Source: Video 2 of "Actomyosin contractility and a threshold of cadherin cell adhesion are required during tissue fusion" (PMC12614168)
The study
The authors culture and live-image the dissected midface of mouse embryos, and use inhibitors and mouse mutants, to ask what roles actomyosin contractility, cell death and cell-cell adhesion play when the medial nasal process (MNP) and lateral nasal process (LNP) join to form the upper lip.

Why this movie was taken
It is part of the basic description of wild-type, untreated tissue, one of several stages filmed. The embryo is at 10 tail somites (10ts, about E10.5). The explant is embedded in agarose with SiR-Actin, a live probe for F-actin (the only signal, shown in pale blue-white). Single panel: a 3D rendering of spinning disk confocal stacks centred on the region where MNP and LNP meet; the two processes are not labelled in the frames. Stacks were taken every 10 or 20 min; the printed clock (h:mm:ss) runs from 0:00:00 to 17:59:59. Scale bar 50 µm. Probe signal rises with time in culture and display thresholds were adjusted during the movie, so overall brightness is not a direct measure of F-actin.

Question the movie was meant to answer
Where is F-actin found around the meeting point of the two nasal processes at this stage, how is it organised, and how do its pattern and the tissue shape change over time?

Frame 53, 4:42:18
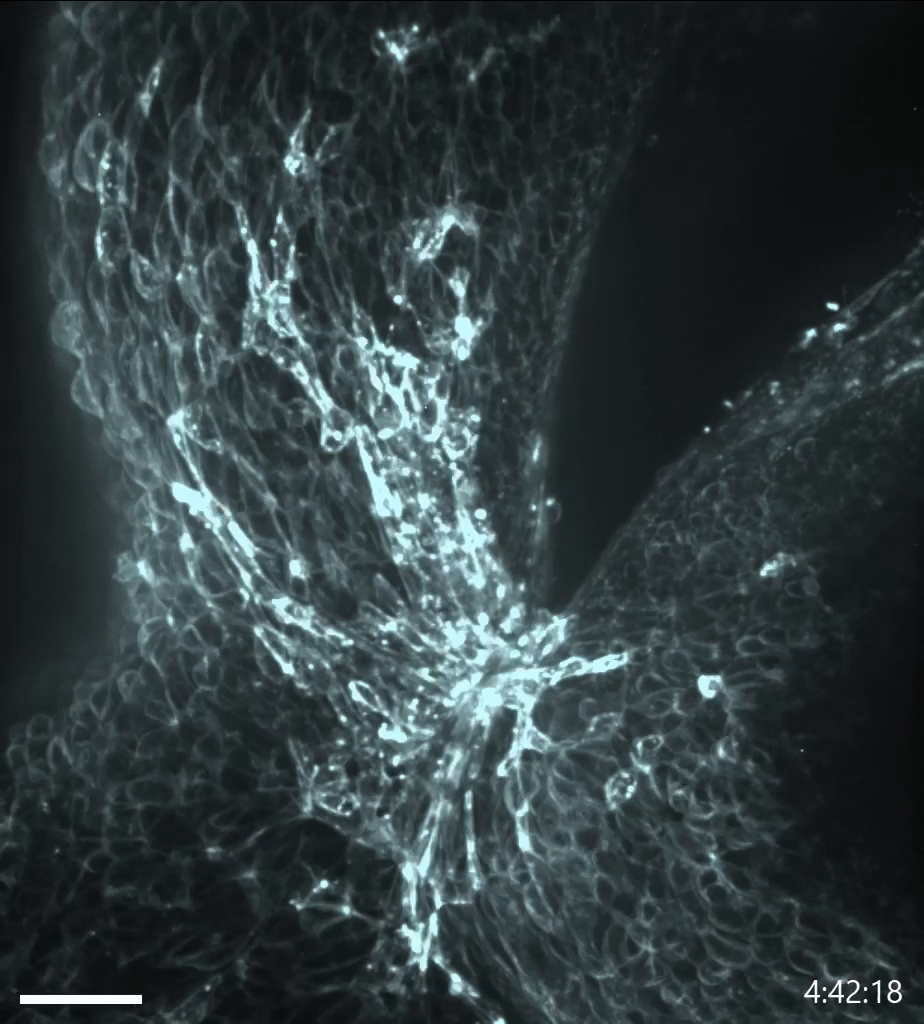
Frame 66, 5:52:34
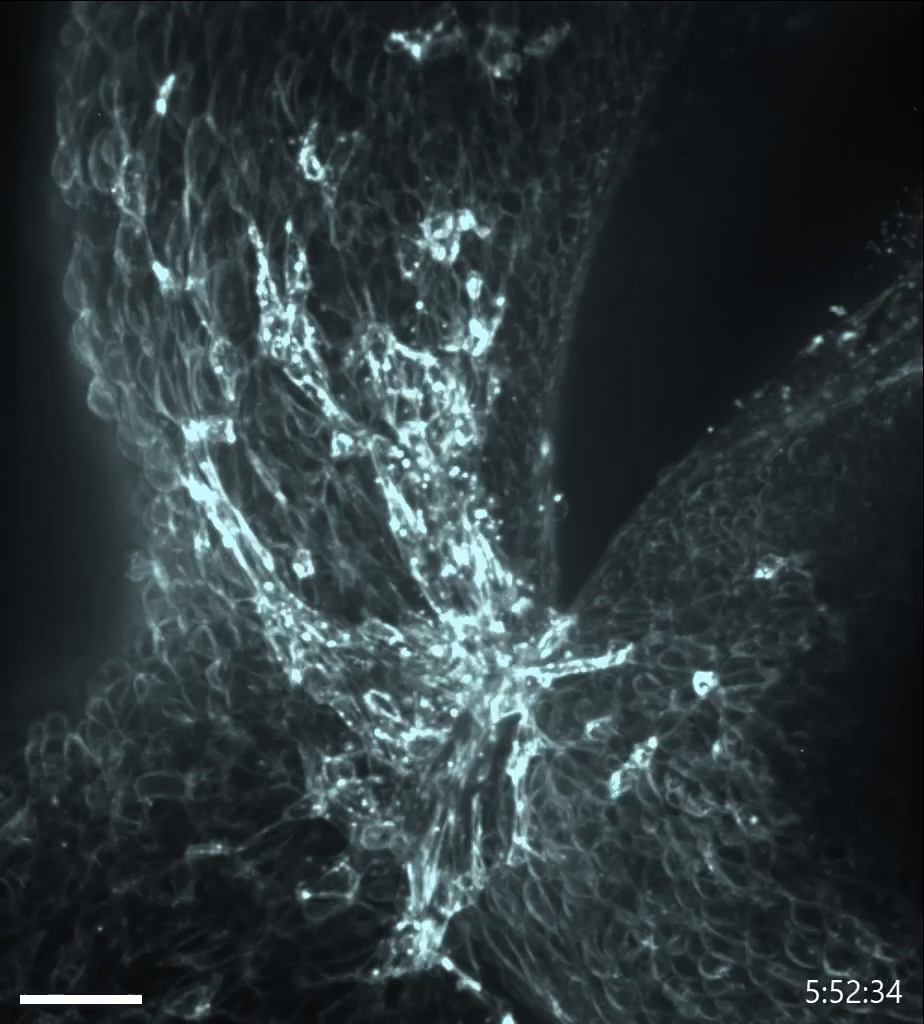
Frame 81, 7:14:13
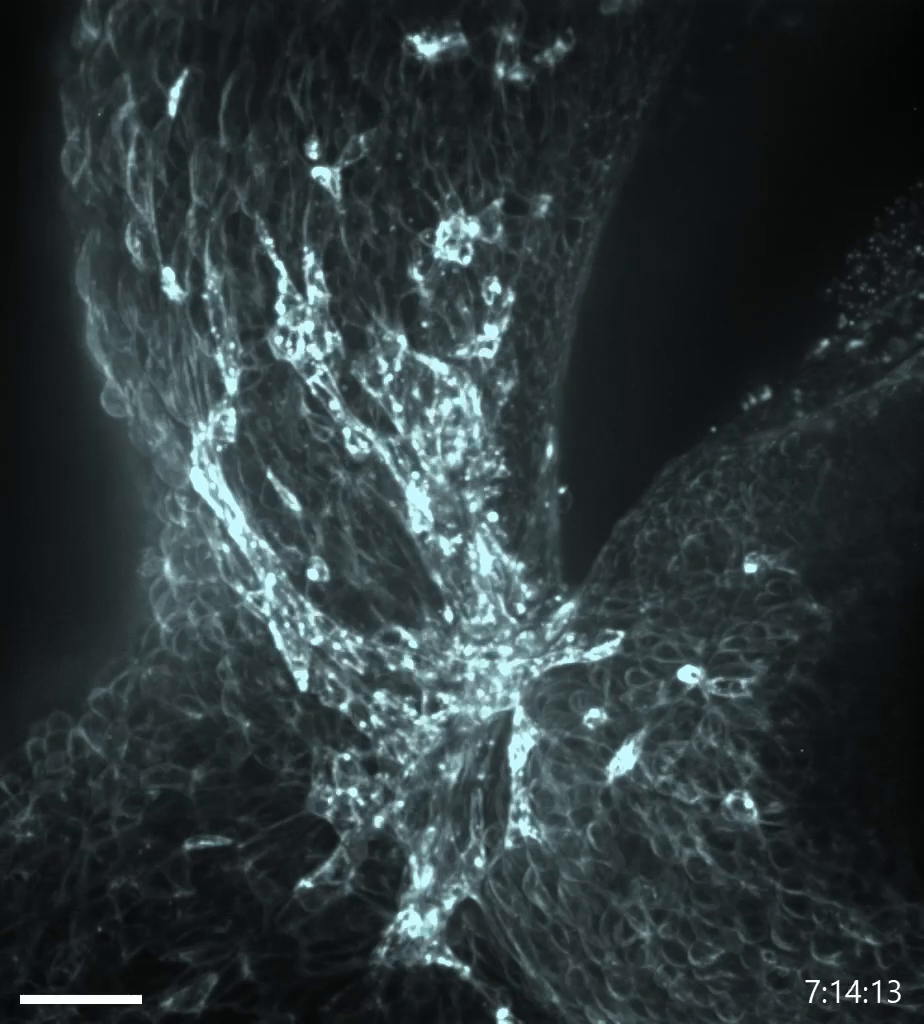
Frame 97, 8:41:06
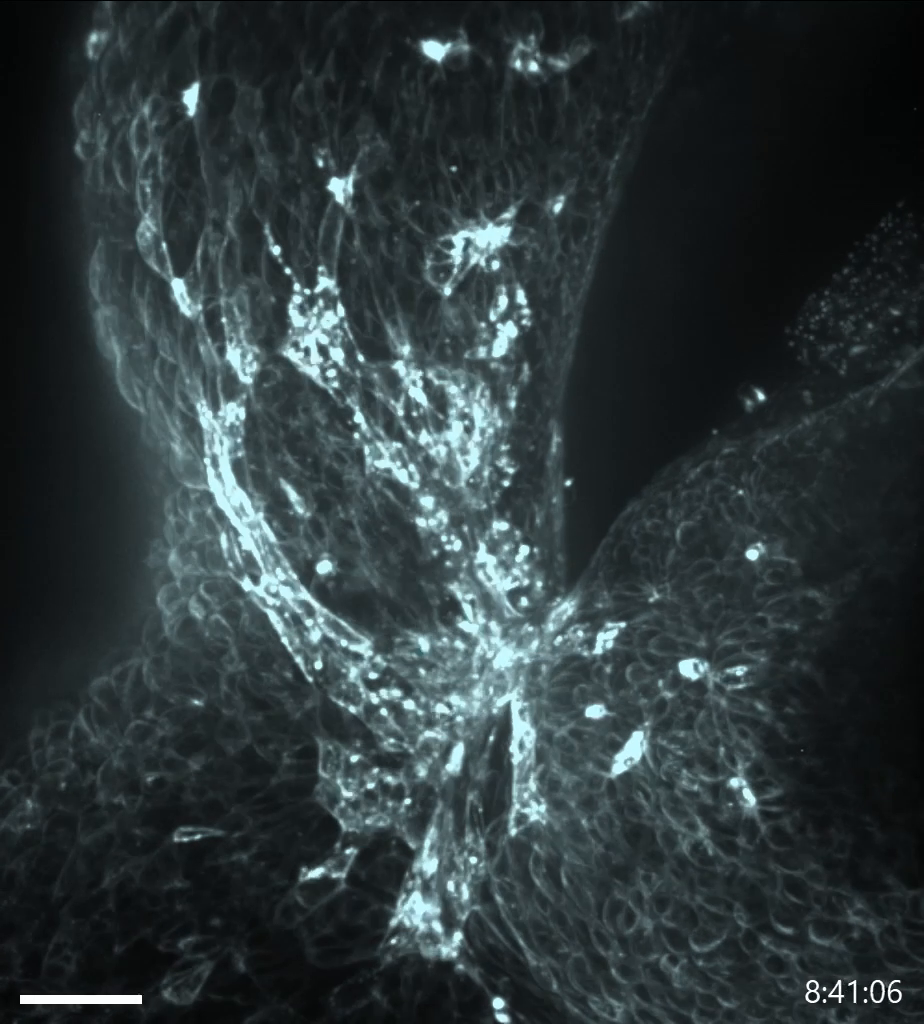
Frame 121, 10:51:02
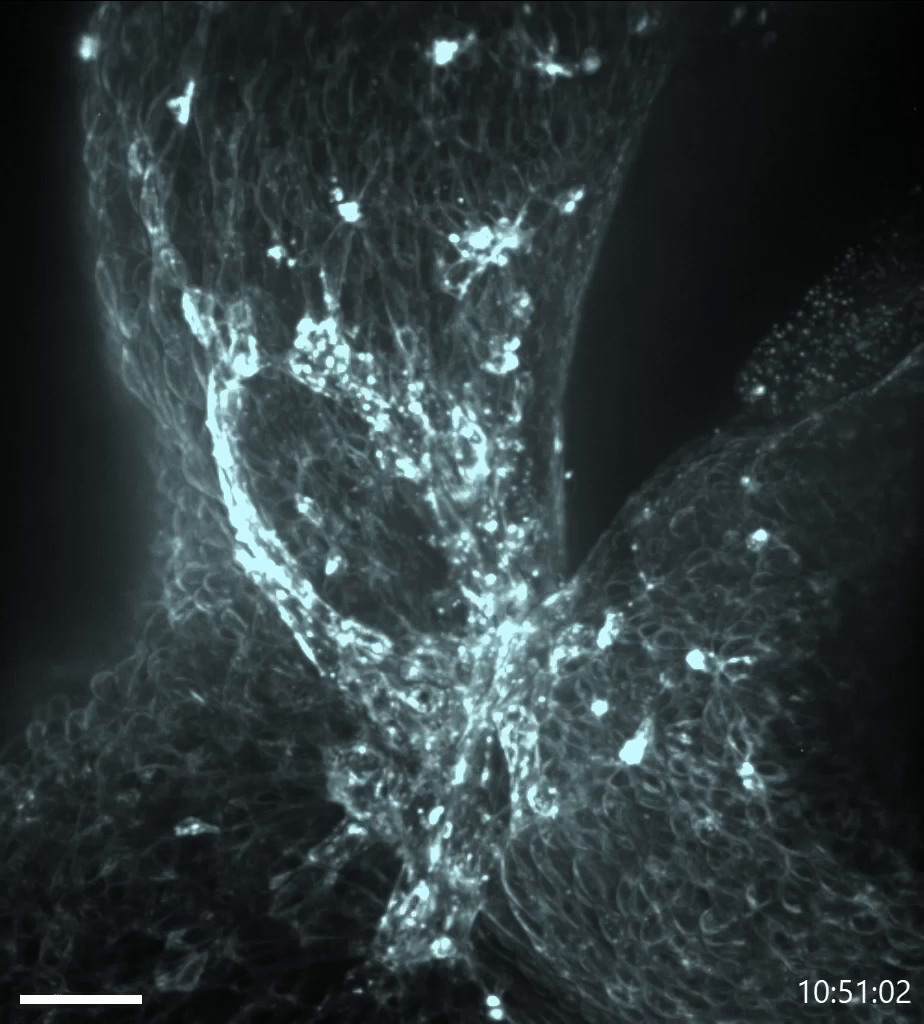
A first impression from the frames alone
Cells inside the oval lose their clear outlines as the actin-rich frame closes around them. Frames: between about 4:00 and 5:00 the enclosed cells have elongated outlines much like their neighbours'. By 8:41-10:51 the interior shows only a faint irregular mesh while the surrounding files thicken, and a thin actin line bridges the heads of the two files, nearly closing the frame. Inference: a surface layer (possibly periderm) may be retracting into the rim and exposing basal epithelium or mesenchyme. Alternatively the patch may be invaginating, or may simply lie deeper. A retraction opening or purse-string-like ring beside a fusion seam is not explained by the background. Display thresholding could also suppress weak outlines next to bright files.

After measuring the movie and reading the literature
Cell outlines fade everywhere, not just inside oval
In one cultured mouse embryo face, cell outlines inside an actin-framed oval beside the future lip seam become fainter, but about as much as elsewhere on the same nasal process, so the fading alone is no evidence that a surface layer is pulling back inside the frame.

What is missing comes first: this is one oval in one explant, rendered in one channel without z-sections or layer markers. Retraction, sinking and junctional loss cannot be tested here.

During the expansion stage of upper lip fusion, actin-rich files spread over the lateral nasal process and here enclose an oval of ordinary-looking epithelium. The first reader saw its cells lose their outlines and proposed that a surface layer retracts into the rim.

The fading is real. Elongated outlines at frames 44-81 become a faint mesh by 97-121, and edge contrast falls from 0.187 to about 0.13. A faint bridge joins the two files from about frame 109.

It is not special to the oval. Contrast fell in 8 of 8 oval tiles (median ratio 0.77) and in 36 of 38 tiles elsewhere on the same process (0.73). The medial process fell in 22 of 28 tiles (0.90) and the maxillary process in 8 of 10 (0.82). Changing the time windows did not change the result. The 95% interval for oval minus surroundings, -0.10 to +0.10, leaves room for a modest local effect. Lateral-process patches fade in 4 of 5 other movies, though one is mixed and some patches are flat; 0 of 5 show a closed oval.

Some measurements lean the other way. Pooled absolute edge signal fell more in the oval than outside up to frame 113 (21% against 12%), but about equally by frame 160, and the tile version shows no excess. The medial process fades less at first, so a uniform display change is not enough. A patch of about 18 by 25 um beside the inner chain becomes nearly textureless after frame 105, following a change of the chain edge from straight to ragged. It could be a breach, a sunken area or blur. It is not empty, and 11-12% of the lateral process is equally smooth late. Once closed, the oval shrinks by about a third by threshold, which fits neither an opening nor proves a purse-string, since the rim thickens.

The cause of the wider fading is untested. The authors report rising probe signal and adjusted thresholds; haze, depth or real actin change may add.

The paper shows the oval in Fig 1D without comment and describes the cables. Palate work already shows actin-edged gaps and cables beside breaking seams.

Verdict: fading confirmed, its restriction to the oval not found, retraction not supported. Sections through the smooth patch stained for E-cadherin, keratin and vimentin would decide.

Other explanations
1. Surface layer retracts into the rim, exposing deeper tissue, in all or part of the oval: about 10%. For: straight chain edge at frames 66-81 turns ragged at 84-97, then the smooth patch appears. Against: equal fading outside, landmark cell and mesh remain, closed oval shrinks. Missing test: layer markers and sections. Optical-flow divergence had both signs (+0.058 to -0.047): uninformative.
2. Patch sinks or lies deeper than its rim: about 10%. For: raised interior floor, smooth patch. Against: same fading outside. Missing test: z-sections.
3. Junctional F-actin is really lost inside the oval as cables grow: about 5%. For: absolute edge SD falls, in pooled data more than in LNP to frame 113. Against: tile ratios equal to LNP.
Separate question, ring closing as a purse-string: late area fall of 32% fits, but so does rim thickening; undecided.

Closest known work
Nearest: PMC9188751 (opened), secondary palate: breaks in the seam widen into a web of epithelial trails with F-actin cables at their edges, shown with E-cadherin, vimentin and lineage markers. Same: actin-rich files around gaps in a fusing epithelium, SiR-Actin explants. Differs: buried palate seam, proven gaps.
PMC4388528 (opened), palate, Lifeact: multicellular cables bound the seam as it breaks; circular actin cables around extruding cells. Differs: seam or single-cell rings.
PMC12614168 (opened): same movie; cables reported, oval visible in Fig 1D, fading not discussed.
PMC13754217, PMC12448320 (abstracts only): actin cables in spinal zippering; review of supracellular actomyosin.
Left as new: only an unexplained oval frame and smooth patch in one explant; nothing established.

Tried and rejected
Fixed boxes suggested an oval-specific loss, but bright files drifted through them; replaced by moving polygons, whole-region medians and tiles. My first reading that MXP does not fade rested on one patch; tiles show 8 of 10 falling. My first label, artefact, was dropped because the cause is untested; "not real" means only that an oval-specific loss was not found. Early oval growth not measurable. Optical flow not used as evidence. Empty hole rejected: interior far brighter than agarose. No splice seen.

